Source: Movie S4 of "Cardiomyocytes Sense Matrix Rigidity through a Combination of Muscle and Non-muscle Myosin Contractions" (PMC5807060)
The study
The authors culture freshly isolated neonatal rat cardiomyocytes on PDMS nanopillars or flat PDMS of defined stiffness, and test how the cells sense the rigidity of their surroundings and what PKC signalling and different myosins do in it.

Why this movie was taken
It follows the early response of a cardiomyocyte to PMA (phorbol 12-myristate 13-acetate, listed at 200 nM), a phorbol ester that activates PKC. It is a single-panel bright-field movie with no fluorescent marker. The cell sits on stiff, fibronectin-coated pillars; the pillar pattern was removed afterwards with a bandpass filter to make the cell easier to see. Frames were recorded at 2 per hour. The clock at top left runs from 0.0 to 7.0, which fits hours, though no unit is printed. The file repeats frames (63 frames, about 16 distinct). No scale bar is visible. The paper does not say exactly when PMA was added relative to the first frame, and does not identify the dark round objects.

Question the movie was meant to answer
Does the cell's outline, edge or area change during PMA treatment, and if so how, where and when?

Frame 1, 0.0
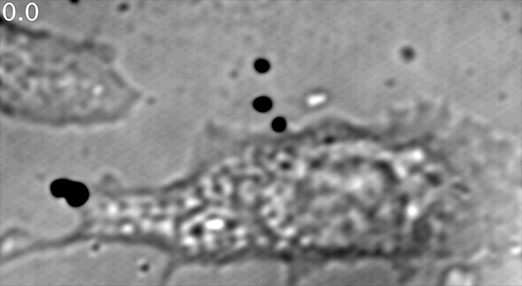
The cell is a neonatal rat cardiomyocyte gripping stiff, fibronectin-coated pillars. Cardiomyocytes generally hold fibronectin through integrins, which link it to actin. Contractile myofibrils pull on these adhesions, while non-muscle myosin and actin assembly shape the edge, so outline reflects a balance between protrusion, adhesion and contraction. PMA mimics diacylglycerol, activating conventional and novel PKCs, which in other cells remodel adhesions, actin and myosin activity. The experiment asks whether that shifts the balance at this cell's edge.

At this point the cell is attached, spread and polarised. Its thick, granular body, probably packed with mitochondria, vesicles and myofibrils, tapers into a narrow arm at one end. A smoother oval in the broad part is probably the nucleus. At the opposite, broad end the body thins into a faint, uneven, ruffle-like lamella, and a small thin fringe also juts from the flank facing the neighbouring cell, where arm meets body. The other flank is a dark border bowed inward between thin extensions that leave it, as expected of an edge under tension between anchor points.

Bright-field contrast shows neither sarcomeres nor PKC activity, and a single frame cannot show whether the edges are advancing or retracting. Because the timing of PMA addition is not given, this may not be an untreated baseline.

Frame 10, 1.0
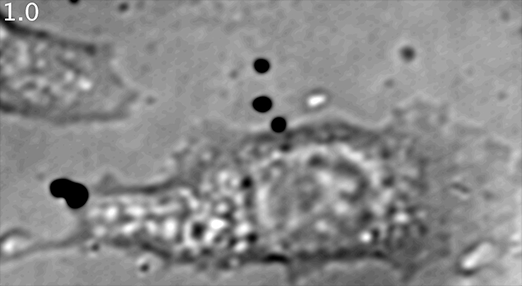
The cardiomyocyte stays spread and anchored through this first interval, gaining ground locally rather than pulling in or expanding as a whole. The clearest gain is on the flank facing the neighbouring cell, where the arm meets the body: by 1.0 the small fringe present at 0.0 has grown into a granular sheet that bulges outward. Actin-driven protrusion probably builds it, with new integrin contacts holding it. The opposite flank begins to spread too: between 0.5 and 1.0 its margin moves outward around the extension nearest the arm, which disappears into a shallow web of cytoplasm. The extensions farther along persist. Together these add only a few percent to the visible outline.

Inside, the oval has moved toward the arm, and its clearer rim, perhaps partly a focus change, supports calling it the nucleus. Granules have also drawn back from the broad end, leaving its thin lamella in place, so organelles shift without the edge following.

PKC activation could loosen adhesions and alter contractility this way, but ordinary cell motility could do the same; the neighbour's tip is also reshaping.

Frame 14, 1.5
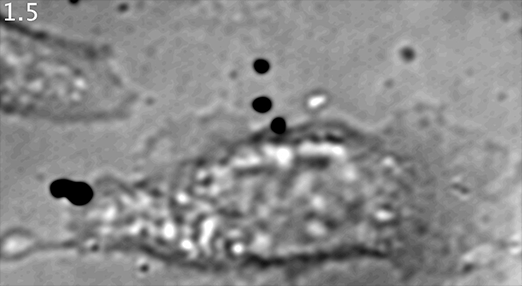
The cardiomyocyte now spreads fastest, adding roughly a tenth to its visible outline in half an hour. The sheet that bulged from the neighbour-facing flank by 1.0 is a sustained protrusion rather than a passing ruffle: by 1.5 its faint margin lies well outside the old border and has widened toward the arm, where the formerly straight, dark border has become thin and irregular. The arm's tip also widens, its inward-curved end filling out. Actin assembly probably pushes these edges forward while local tension along the arm relaxes. PKC activation could favour both, but the movie has no untreated control.

The gain is uneven rather than strictly one-sided. Beside the arm, the opposite flank slides outward and fills its former bays with a thin fringe beyond the old dark border; nearer the broad end that border and its extensions stay in place. The broad-end lamella persists without clear advance.

Inside, refractile material now lines up beneath the neighbour-facing border and the oval's rim is no longer distinct, so the nucleus cannot be followed reliably. Organelle rearrangement, cell flattening or a slight focus change could each explain this.

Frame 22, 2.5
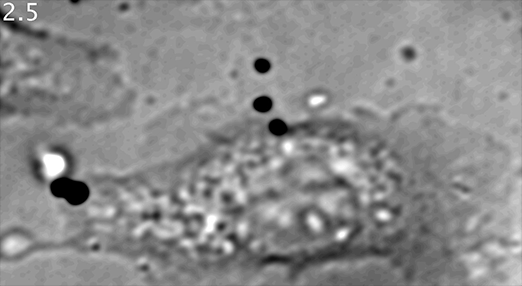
The cardiomyocyte now spreads at a second site while its first sheet keeps growing. A thin sheet fills the notch between the neighbour-facing flank and the broad end, its scalloped margin becoming clear only between 2.0 and 2.5. The older sheet beside the arm pushes a little farther out with a fainter, smoother margin, so the protruding edge now occupies much of this flank. Beside the arm, the opposite flank keeps its thin fringe and creeps outward slightly; nearer the broad end its border and one clear extension stay anchored. Visible outline area rises by about another twentieth, a slower pace than before 1.5.

Both thick, dark borders fade, the opposite one mainly near the arm, and the refractile band beneath the neighbour-facing border breaks into fine granules. Lower cortical tension would let the body thin and its organelles disperse, and PKC could promote that. However, the neighbouring cell's borders also fade, which fits either a shared response or a focus change.

The oval rim with bright inclusions, probably the nucleus with nucleoli, is again traceable in the broad half.

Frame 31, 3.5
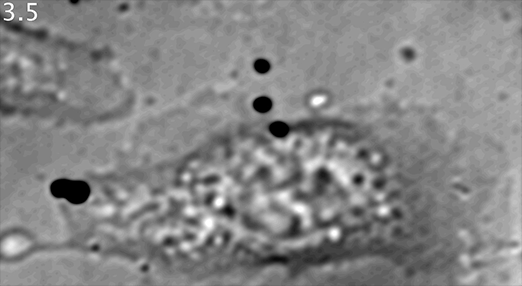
The cardiomyocyte keeps its gained ground and extends it only slightly, as spreading slows. Beside the arm, the thin sheet now has a traceable margin that runs up to the neighbour's tip, then turns sharply back to meet the arm about midway along its length; the arm's outer half still has its own border. Near the broad end, the scalloped margin straightens by 3.0, then grows faint, as if the lobes filled in. Continued actin assembly with new adhesion probably sustains this edge. The opposite border creeps outward a little beside the arm, but its body side and remaining extension hold their places. The added area is within a few percent.

The thick, granular body does not spread with the sheet: its neighbour-facing border darkens again by 3.0 and forms a smooth arch by 3.5. The neighbour's border also darkens by 3.5, so focus probably caused part of the earlier fading. The opposite border does not recover its contrast, so thinning on that side remains possible.

Granules rearrange and the nuclear rim is lost again. Organelle movement, focus or different beat phases could contribute; half-hourly frames cannot separate them.

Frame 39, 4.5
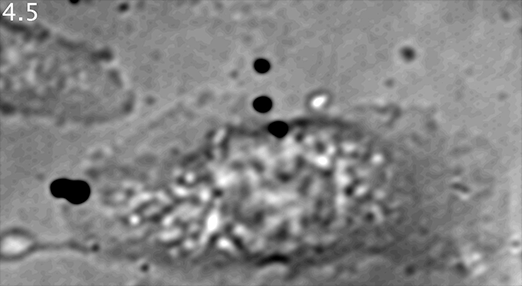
The cardiomyocyte resumes spreading along its arm. The sheet ended midway along the arm at 3.5; by 4.0 that end has blurred and the arm's own border has vanished, and by 4.5 a thin margin carrying small, irregular densities runs nearly to the arm's tip. The wedge between sheet and arm has therefore filled, most likely by renewed actin-driven protrusion stabilised by new adhesions. Elsewhere the sheet's margin, which already reached the neighbour's tip, hardly advances; contact could limit it there, but so could adhesion or membrane tension. Toward the broad end, the faint margin sharpens into uneven, ruffle-like folds without moving clearly outward. The opposite border barely moves.

The thick body changes too. Granules near the arm's tip draw back toward the body by 4.5, leaving a smoother, probably thinner region without retraction of the tip. The neighbour-facing arch becomes a blunt shoulder where body meets arm, so thick cytoplasm bulges into part of the earlier sheet. Local actomyosin or microtubule-based transport could shift this material; PKC's contribution remains untested here. The nuclear rim stays uncertain.

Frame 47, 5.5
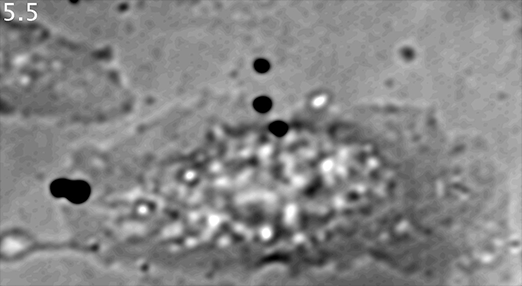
The cardiomyocyte finishes widening its arm and consolidates the rest of its edge. Between 4.5 and 5.0 the margin of the opposite flank near the arm's tip drops outward, and the corner of the neighbour-facing sheet moves slightly closer to the tip, settling by 5.5. The former arm is now a broad, thin-edged region about twice as wide as at the start. Toward the broad end, the uneven folds seen at 4.5 give way by 5.0 to a thin, nearly straight margin ending in a corner, which persists at 5.5. Ruffles there have probably settled into an edge held taut between adhesions, perhaps by actin bundles. The sheet beside the arm develops faint lines parallel to its margin by 5.0; they could be folds or actin bundles. Shallow concave arcs become clearer on the opposite flank, consistent with tension between anchor points.

Inside, granules near the arm look elongated and aligned at 5.0, then rounded and scattered at 5.5. Transport along filaments or blur from a beat could explain this. Some granules again extend toward the arm's tip, so their withdrawal at 4.5 was not lasting. PKC could favour this spreading, but the movie cannot isolate its effect.

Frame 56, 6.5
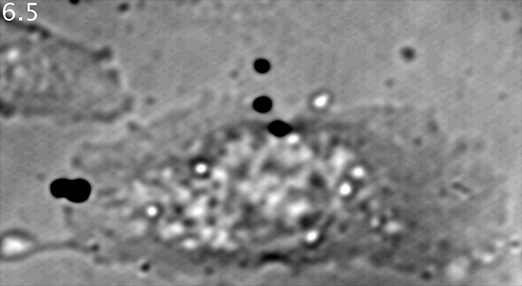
The cardiomyocyte holds its enlarged outline while its thick interior keeps reorganising, so spreading has probably neared a plateau. Beside the arm, the sheet's margin stays close to its 5.5 position, and its rounded corner near the arm's tip becomes easier to trace. Toward the broad end, the straight margin persists at 6.0 and only grows fainter by 6.5, without clear retraction. The opposite border also stays put, suggesting that adhesion balances tension around most of the edge.

Inside, granules draw back from the broad end, leaving a wider, smoother zone behind the lamella, and the blunt shoulder beside the arm softens into a low arch. Cytoskeletal transport or local thinning could do this without moving the edge. Fine curved streaks appear near the opposite border by 6.0 and partly persist at 6.5; they may be actin bundles or myofibrils, but bright-field cannot identify them. Sharper round inclusions at 6.5 could be vesicles or lipid droplets, with focus contributing. A stable outline is compatible with sustained PKC activity, but does not demonstrate it.

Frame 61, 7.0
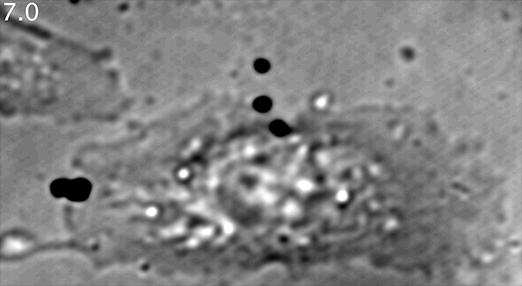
The cardiomyocyte ends the movie in its spread state, with edge advance stalled while its interior keeps moving. The sheet beside the arm keeps its 6.5 margin and rounded corner, now easier to trace, and the straight margin toward the broad end and the scalloped opposite border show no clear movement. Adhesion and tension therefore probably remain balanced. Over the whole movie, the visible outline grows by roughly 30%. Most of that came by 2.5, with a later filling of the wedge beside the arm between 3.5 and 5.5; the neighbour-facing flank gained most, the opposite flank less and mainly beside the arm. There is no sign of collapse.

Inside, one round inclusion shifts toward the arm while another nearby barely moves, so organelles move locally rather than with the whole body. Granules beside the arm gather into elongated clusters, and curved streaks follow the body's broad side, perhaps marking cytoskeletal bundles. A rounded region with a partial rim and dark centre may be the nucleus, though focus could contribute.

Early spreading followed by a plateau fits PKC-driven edge remodelling, but one cell without an untreated control cannot establish that cause.

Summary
The neonatal rat cardiomyocyte holds stiff, fibronectin-coated pillars, probably through integrins, and its outline reflects actin-driven protrusion working against adhesion and contractile tension. PMA activates PKC, which in other cells can shift this balance. At 0.0 the cell is polarised, with a thick granular body, a narrow arm and dark borders, the one away from the neighbour bowed inward between thin extensions. A thin sheet grows from the neighbour-facing flank where body meets arm, a little by 1.0 and fastest between 1.0 and 1.5; over the same time the opposite flank slides outward beside the arm and fills its bays. By 2.5 the notch toward the broad end fills too.

The sheet's margin reaches the neighbour's tip by about 3.0 and stops there. A later episode, from about 3.5 to 5.5, carries the sheet along the arm nearly to its tip, so that the arm ends about twice as wide as it began. After 5.5 the edge holds while granules keep rearranging, without collapse.

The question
Yes: the outline changes and the visible area increases. Traced by hand and leaving out the cropped, faint broad end, it grows by roughly 30%: about a tenth of the starting area between 1.0 and 1.5 alone, more than a fifth in total by 2.5, and nearly all by 5.5. The neighbour-facing flank and the arm gain most; the opposite flank gains less, mainly beside the arm. Thick, dark borders give way to thin margins, although focus contributes.

The movie answers this well for where and when, less well for how much: faint margins make steps of a few percent uncertain, and the broad end is not measurable. Without a PMA addition time or untreated control, it cannot show that PKC caused the change.

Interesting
1. The thin sheet expands while most granules stay in the thick body, and granules also withdraw from the broad end, mostly by 1.5, without its lamella retracting. Peripheral actin may exclude organelles, or the sheet may simply be too thin for them. I am fairly confident of the separation, not its cause. Live actin, microtubule and mitochondrial labels would test it.

2. The neighbour's pointed tip becomes slightly shorter and blunter between about 1.0 and 3.0, while this cell's sheet advances to meet it, and its granules also draw back from that tip. The neighbour does not spread in the same way. Contact may restrain both edges, or the cells may differ in shape, adhesion or type. Confidence is moderate for the change, low for its meaning. Tracking isolated and touching cells, with and without PMA, would help.

3. The opposite border stays scalloped as the cell spreads: deep bays beside the arm fill in, while shallower arcs remain or appear toward the broad end. Such arcs suggest tension between discrete adhesions, but in U2OS cells on structured surfaces they form even without non-muscle myosin IIA (PMC8391736), so they do not show which myosin pulls. Confidence is moderate for the shape, low for the mechanism. Paxillin and actin imaging, pillar-deflection measurements and selective myosin inhibition could test it.

